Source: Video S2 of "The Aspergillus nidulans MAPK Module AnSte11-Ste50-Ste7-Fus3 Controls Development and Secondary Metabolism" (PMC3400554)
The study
The authors examine the A. nidulans counterparts of the yeast mating-pathway kinases Ste11, Ste7 and Fus3 and the adaptor protein Ste50. They use deletion mutants, protein purification, and fluorescence imaging of tagged proteins in living fungal cells.

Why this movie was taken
It is part of the live imaging of individual module components. It shows a living fungal cell expressing the adaptor AnSte50 (SteD) fused to sGFP (green), described elsewhere in the paper as a functional fusion replacing the native gene. Red marks the nucleus; the caption does not name the red marker here, but it is probably mRFP::Histone2A, as in the companion movies. One panel, green and red merged. Spinning disc confocal microscopy is the likely method. Each frame is a single focal plane, so anything outside that plane is not seen. Frames are 2 min apart, 12 frames, 0 to 22 min on the printed clock (h:min:s). Scale bar 1 µm. No treatment is stated.

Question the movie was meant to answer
How is the AnSte50-GFP signal distributed in the fungal cell, and does its position change over time relative to the nucleus and the cell edge?

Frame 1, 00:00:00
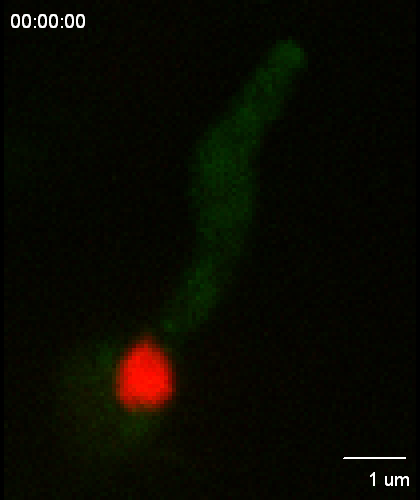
This is most likely a young germling of *A. nidulans*: a swollen spore, seen as a dim rounded body, has sent out a slender germ tube that grows by delivering membrane and wall material to its tip. AnSte50 (SteD) is an adaptor. In yeast, Ste50 binds the MAPKKK Ste11 and helps bring it to membrane-bound activators, so that Ste11 can activate Ste7 and Ste7 can activate the MAP kinase Fus3. Fus3 can enter the nucleus and act on transcription factors. The movie asks where the adaptor stays along this route from cell edge to nucleus.

At the start, AnSte50-GFP is spread through the germ-tube cytoplasm, with a signal at the tip about a third above the tube average. That fits a mostly soluble pool with some adaptor probably held at the growth site, though one frame cannot show whether this is stable. No continuous membrane rim is evident. The faint spore body may lie partly outside the focal plane, so its weak signal need not mean less protein.

The single visible nucleus sits where the spore meets the tube, tapered toward the tube. It may be drawn or squeezed into the neck, probably by microtubule-based forces. AnSte50 taken on its own is weaker over the nucleus, at about two thirds of the surrounding cytoplasm, so the nuclear marker is not hiding an enrichment. In *Neurospora crassa* hyphae the homologue STE-50 is likewise cytosolic and kept out of nuclei (PMC4239118).

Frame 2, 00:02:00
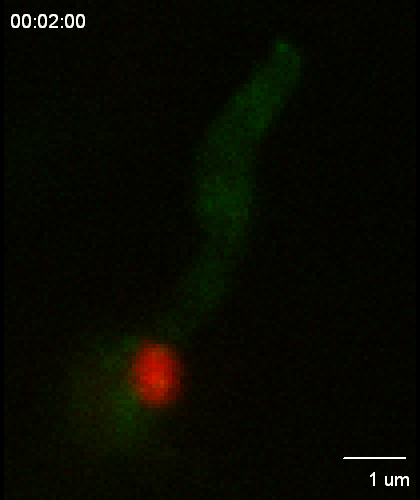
The nucleus has lost its taper and become a rounder, more compact oval, still at the spore-tube junction. If it was being pulled toward the tube, that pull was brief and produced no passage through the neck. Microtubule motors commonly tug fungal nuclei back and forth, so a relaxed pull is plausible. However, the nuclear marker is also much dimmer, so a change in the plane through the nucleus, or bleaching, could explain part of the apparent shrinkage. The nucleus's centre shifts sideways by about 0.2 µm, more than twice as far as the tube or spore, but mainly because its spore-side edge has drawn in while the opposite edge stays put, so it is not clear migration.

AnSte50 remains spread through the cytoplasm, but its apical signal now includes a small spot to one side of the tip. This could be adaptor gathered at a membrane patch where growth is being directed, though tip extension is not evident and one appearance does not establish a stable site. A small faint AnSte50 spot lies within the outline of the dimmer nucleus and brings the signal there close to that of the surrounding cytoplasm. Adaptor just above or below the nucleus could look the same, and there is no clear nuclear accumulation.

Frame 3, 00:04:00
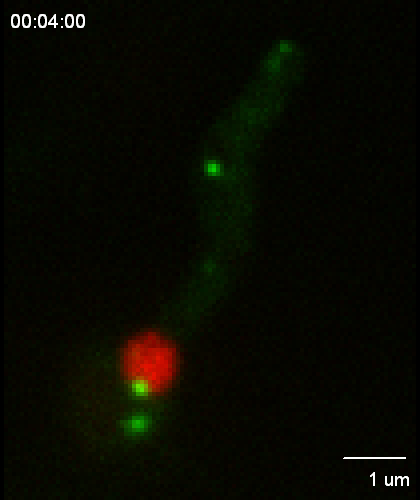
AnSte50 now appears in compact foci as well as the diffuse cytoplasmic pool. One bright focus overlaps the spore-facing edge of the nucleus, a second lies about half a micrometre deeper in the spore, and another sits at the side of the mid-tube, near the cell edge. The adaptor probably collects in multi-protein assemblies or on small membrane carriers. The cytoplasmic haze is weaker, which would fit recruitment from the soluble pool, but bleaching or foci drifting into the focal plane could look similar. With two minutes between frames, none can be traced to an origin or given a direction.

The nuclear-edge focus could be docked at the envelope, where a kinase module might hand its signal to the nucleus, or simply lie above or below it. The nuclear interior shows no general AnSte50 enrichment. The apical spot persists, strengthening the case for a tip site. The nucleus looks broader again, so its earlier compactness was probably largely a focal-plane effect.

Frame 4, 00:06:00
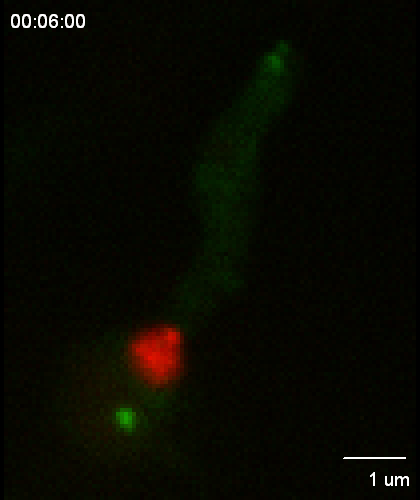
AnSte50's contact with the nuclear edge was short-lived: that focus and the one at the side of the mid-tube have both gone within two minutes, leaving a single bright focus in the spore, about 0.7 µm from the nuclear edge. These assemblies therefore probably move or come apart quickly, or slip out of the focal plane. The remaining focus could be the deeper one shifted by about 0.2 µm, or the former nuclear-edge one that has moved away by about 0.5 µm. The loss weakens the idea of a lasting dock at the envelope, and AnSte50 is still not enriched inside the nucleus.

At the tip, the brighter signal now lies about a quarter of a micrometre behind the apex, with a weaker spot still at the apex. The adaptor thus keeps returning to the apical region without being fixed at one point, perhaps on vesicles or endocytic patches, though the tip has not visibly advanced. The nucleus is more angular, with one corner toward the tube, perhaps another weak tug or a slightly different optical slice.

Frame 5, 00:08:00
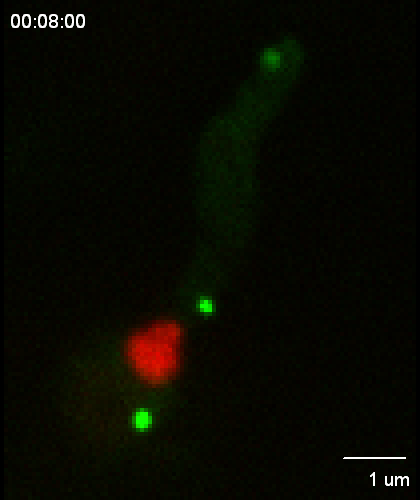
AnSte50 is now concentrated in three compact foci, two of them on opposite sides of the nucleus. A bright new focus lies at the tube base, about 0.6 µm beyond the nucleus and right at the edge of the cytoplasm, as if against the plasma membrane. The spore focus is probably the one seen two minutes ago, displaced by about 0.25 µm and much brighter. That small net shift fits local jostling better than sustained motor transport, although a longer excursion between frames would be missed. Bleaching cannot explain brightening, so the foci have either gathered more adaptor or come into better focus. The new focus could have assembled there or arrived from elsewhere.

Near the tip, the adaptor keeps a subapical spot, now clearly at the side of the tube and about 1.4 times brighter, while the separate apical spot has gone. This favours a patch or carrier near the lateral membrane over a fixed cap at the apex. The nucleus points more clearly into the neck, consistent with a renewed weak pull, but it has not moved through. Its interior holds less AnSte50 than the cytoplasm around it.

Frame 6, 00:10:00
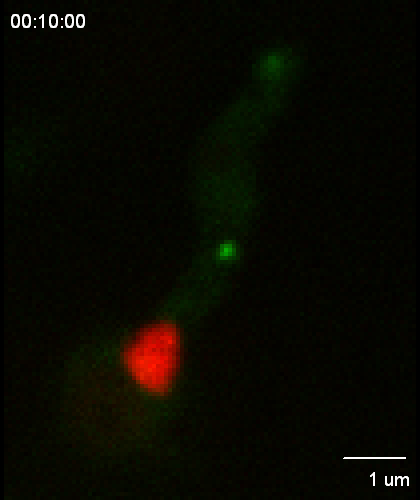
AnSte50's foci have rearranged again: the bright spore focus is gone, and the only strong focus near the nucleus is now along the tube edge, about 1 µm farther toward the tip than the tube-base focus was. If it is the same assembly, its net speed is only about 0.5 µm/min. Microtubule motors carry fungal endosomes at micrometres per second, so this would mean interrupted runs, slow drift or diffusion. It could equally be a newly formed focus.

The spore focus may have dispersed or left the plane; the cytoplasm of the tube base is now clearer, which hints at a changed focal slice. Its loss leaves the identity I inferred for it across earlier frames uncertain.

The subapical adaptor spot stays almost in place but is dimmer and more diffuse, so this region is the most persistent site so far. The nucleus has lost its pointed corner and is broadly wedge-shaped, still at the neck, with no AnSte50 focus at its edge or clear enrichment inside.

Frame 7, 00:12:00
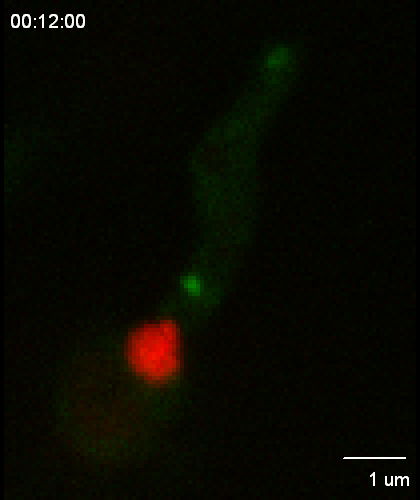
AnSte50's main focus is back near the nucleus. If it is the same assembly, it has travelled about 0.8 µm toward the spore and now sits roughly 0.7 µm from the nuclear edge. This reverses the tipward shift of the previous interval and weakens the idea of steady one-way drift. It has also changed sides of the tube, from nearer one flank to nearer the other, so it is probably not anchored to one membrane patch. A bidirectionally carried endosome or a diffusing complex would fit, as would one focus dissolving while another forms.

In the spore, AnSte50 now forms a faint outer band around a dimmer round interior, whereas at the start the interior was the brighter part. That interior carries weak signal in the nuclear-marker channel, so it is probably a vacuole that keeps the adaptor out. A change of focal plane may have revealed it, because a neighbouring cell has also been coming faintly into view over the last few minutes.

The adaptor persists near the tip, now marginally closer to the apex in a small elongated patch, with no clear tip advance. The nucleus is rounder, with a small corner toward the tube, and remains at the neck. Its interior shows no AnSte50 enrichment, and the focus does not touch its edge.

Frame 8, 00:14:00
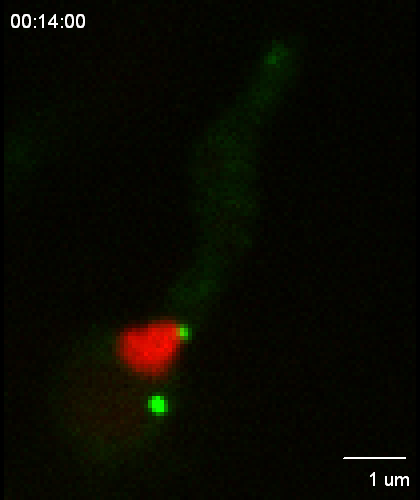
AnSte50 has again come into contact with the nuclear edge, this time as a small focus at the nucleus's tube-facing corner. If this is the tube-base focus from two minutes ago, it has moved about 0.8 µm toward the spore. A second, much brighter focus has appeared in the spore, roughly 0.5 µm from the nucleus and near the cell edge. It matches the size of the spore focus seen at 8 minutes and lies only about 0.35 µm from that position, so the same assembly may have left the focal plane and come back. It could also have assembled within two minutes, since no bright precursor was visible there at 10 or 12 minutes.

Contact at the nuclear edge therefore recurs, which fits repeated brief encounters better than a lasting dock. The slight overlap could still be optical, and AnSte50 in the interior is at about two thirds of the cytoplasmic level.

The nucleus has become wedge-shaped, its corner drawn out toward the focus. That corner might mark the spindle pole body, where microtubules pull and minus-end-directed cargo would gather, but this is a guess. The nucleus has not entered the tube. The apical AnSte50 patch persists with little change in brightness, without clear tip growth.

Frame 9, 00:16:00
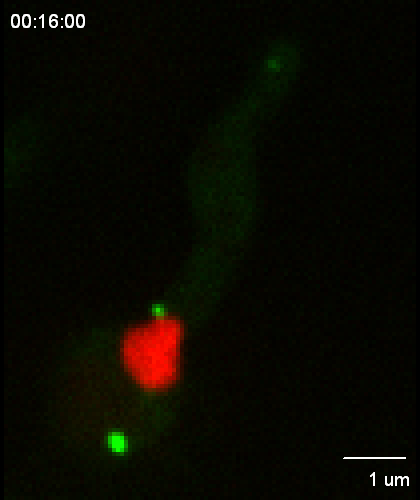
AnSte50's two foci near the nucleus are both still present but have moved differently, so they do not shift together as the whole cell would. The bright spore focus, similar in size and so probably the same assembly, has moved about 0.9 µm toward the spore's far end and now lies roughly 1 µm from the nucleus. It saturates the image in both frames, so its brightness cannot be compared. A carried membrane compartment or a diffusing complex would fit.

The smaller focus still sits against the nucleus's tube-facing side, its centre about 0.15 µm outside the nuclear edge, but about half a micrometre from its last position, across the neck. If it is the same focus, contact may last longer than a brief encounter, although sliding along the envelope and separate visits look alike here. The nuclear corner has not followed it, which weakens my spindle-pole-body guess.

The nucleus is longer toward the spore, through reshaping or a different optical slice, with no entry into the tube or internal AnSte50 enrichment. The apical spot is slightly farther back and about as bright as before, again without clear tip growth.

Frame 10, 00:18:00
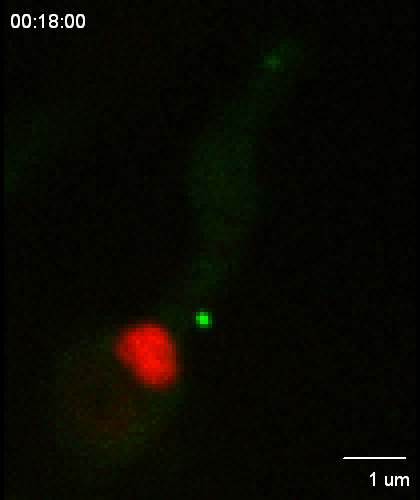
AnSte50 has lost contact with the nucleus again. The envelope-touching focus is gone, and the only strong focus now sits at the tube base, about 0.6 µm from the nucleus and right at the edge of the cytoplasm. If it is the same assembly, it moved about 0.7 µm across the neck and gained adaptor or came into better focus. The bright spore focus has also vanished. It could have been carried here, about 2.4 µm in two minutes and well within motor range, but the present focus is smaller, so dispersal or loss from the focal plane is equally possible.

The position is within about 0.2 µm of the tube-base focus seen at 8 minutes, which hints at a preferred site at the cell edge, perhaps on the plasma membrane, that foci visit or form at. Two appearances could also be chance. The separation weakens the idea of prolonged docking at the nucleus and again favours transient visits, if the earlier contact was real at all.

The nucleus has lost its tubeward corner and become a smoother, tilted oval, consistent with a relaxed pull or a different slice. It remains at the neck without internal AnSte50 enrichment. The weak apical patch persists nearly in place, without clear tip growth.

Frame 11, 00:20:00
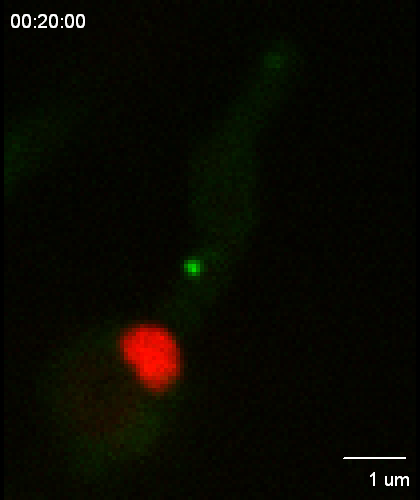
AnSte50's main focus now lies tipward of the nucleus, away from the envelope. If it is the focus from two minutes ago, it has shifted about 0.8 µm and crossed to the tube's opposite flank, leaving it roughly 1.1 µm from the nuclear edge. The nucleus barely moved, so this is not whole-cell drift. The focus lies about 0.3 µm from where one sat at 12 minutes, so foci again return to a similar stretch of the tube base. This suits back-and-forth transport, diffusion or re-formation at favoured places better than one-way delivery to the nucleus. The net 0.4 µm/min is far below motor speed, but pauses and reversals between frames would be hidden, and replacement by a new focus remains possible.

The focus is slightly dimmer, and the apical patch is fainter and more diffuse but in the same place, without clear tip growth. In the spore, AnSte50 is now most clearly confined to an outer band, about 1.4 times brighter than the round interior that lies against the nucleus. The nucleus has a shallow notch on the side facing that interior, perhaps dented by a vacuole there, or a different slice. It stays at the neck, with no internal AnSte50 enrichment.

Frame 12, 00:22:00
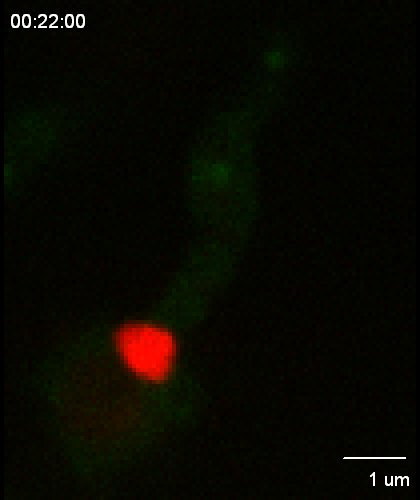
AnSte50 now has no bright focus in the plane for the first time since 4 minutes, and the cytoplasmic pool again dominates. The tube-base focus has vanished, and a much fainter, broader spot lies in the middle of the tube about 1.6 µm closer to the tip, at the same level as the mid-tube focus seen at 4 minutes. Motor transport could cover that distance easily, and a focus sitting slightly above or below the plane would look this blurred, but dispersal plus a separate weak assembly fits equally well. The tube-base haze has not visibly brightened enough to show that the adaptor was released there.

The apical spot is more compact but no brighter than two minutes ago, at about a third of its 8-minute peak, and still without clear tip advance. The adaptor there has therefore mostly declined since 8 minutes, through loss, bleaching or the tip leaving the focal plane. The nucleus has lost its notch and become a blunt wedge, probably from reshaping or a different slice, and remains at the neck.

Across the movie, AnSte50 occupies the cytoplasm, a recurring apical site and changing foci that only occasionally meet the nuclear edge. Its signal inside the nucleus never exceeds that of the nearby cytoplasm and is now about half of it. No continuous membrane rim is evident, which fits a cytoplasmic adaptor, though what the foci are remains unknown.

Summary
AnSte50 is an adaptor. In yeast, Ste50 links the MAPKKK Ste11 to activators at the membrane, and only the last kinase, Fus3, needs to reach the nucleus. In this probable germling, AnSte50 began as a diffuse cytoplasmic pool, modestly stronger at the tube tip (0 min). From 4 min, part of it appeared in compact foci that changed place and number between frames. At 8 min there were three: one in the spore, one at the edge of the tube base and one behind the tip. At 16 min one focus sat against the nuclear edge and a brighter one lay deep in the spore. At 22 min only a faint mid-tube spot and the apical spot remained. The apical signal peaked at 8 min and fell to about a third by 20 min. The tip did not visibly advance, so I can no longer call it an active growth site. The nucleus changed outline but stayed at the spore-tube junction. The printed bar makes the nucleus about 1.0 by 0.8 µm, while nuclei in the companion AnSte50–AnFus3 movie are roughly 2 to 3 by 1.4 to 2 µm on its bar. My distances and speeds may therefore be too small by about twofold.

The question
Partly answered. AnSte50 is mainly cytoplasmic, with an apical or subapical spot (6, 12, 16 and 22 min) and changing foci. Inside the nucleus its signal is about 0.5 to 1 times that of nearby cytoplasm and never higher, so it is not concentrated there. The *Neurospora* homologue STE-50 is also cytosolic and excluded from nuclei (PMC4239118). No continuous membrane rim is evident; the peripheral band in the spore (12, 20 and 22 min) looks like cytoplasm around a vacuole. The foci do change position. They lie at the cell edge at 8 and 18 min, in nearly the same place at the tube base, and against the nuclear edge at 4, 14 and 16 min, where contact could be optical overlap. Whether single foci travel, or dissolve and re-form, cannot be decided from one plane every 2 min.

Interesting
1. AnSte50 foci came and went between frames. The strongest saturated the image at 8, 14 and 16 min, so no peak time can be given. Similar foci appear in the companion movies of AnSte7-GFP and of AnSte11–AnSte7 and AnSte50–AnFus3 complexes, which makes kinase-module assemblies the likeliest reading. Endosome-borne complexes or aggregates are not excluded. One AnSte11–AnSte7 focus there stays visible for about 35 min with slow drift, and one AnSte7-GFP focus stays beside a nucleus from 12 to 26 min, so the rapid turnover here may partly be foci leaving the plane. Imaging every second in several planes, with tagged Ste11 and an endosome marker, plus microtubule depolymerisation, would separate these.

2. The apical spot persisted without tip advance, as does the apical AnSte7-GFP spot in its companion movie. It may mark a paused or polarised site, perhaps one ready to sense a partner. In communicating *Neurospora* germlings STE-50 comes and goes at tips every three to five minutes (PMC4239118). Here I see only one rise and fall, though 2 min sampling would resolve such a cycle poorly. A neighbouring cell came into view beside the germling from 10 min, but nothing shows the two interacting. Co-imaging actin or exocyst markers, faster recording and a closer partner would test it.

3. The spore contains a round region with weak signal in the nuclear-marker channel, edged by AnSte50 from 12 min and most clearly at 20 min. It may be a vacuole that excludes the adaptor and holds degraded marker or autofluorescence. Its emergence could be real or a focal change, since the neighbour brightened over the same minutes. My confidence is moderate that it exists and low that it grew. A vacuole dye, an untagged control and several focal planes would test this, and whether the vacuole dents the nucleus.

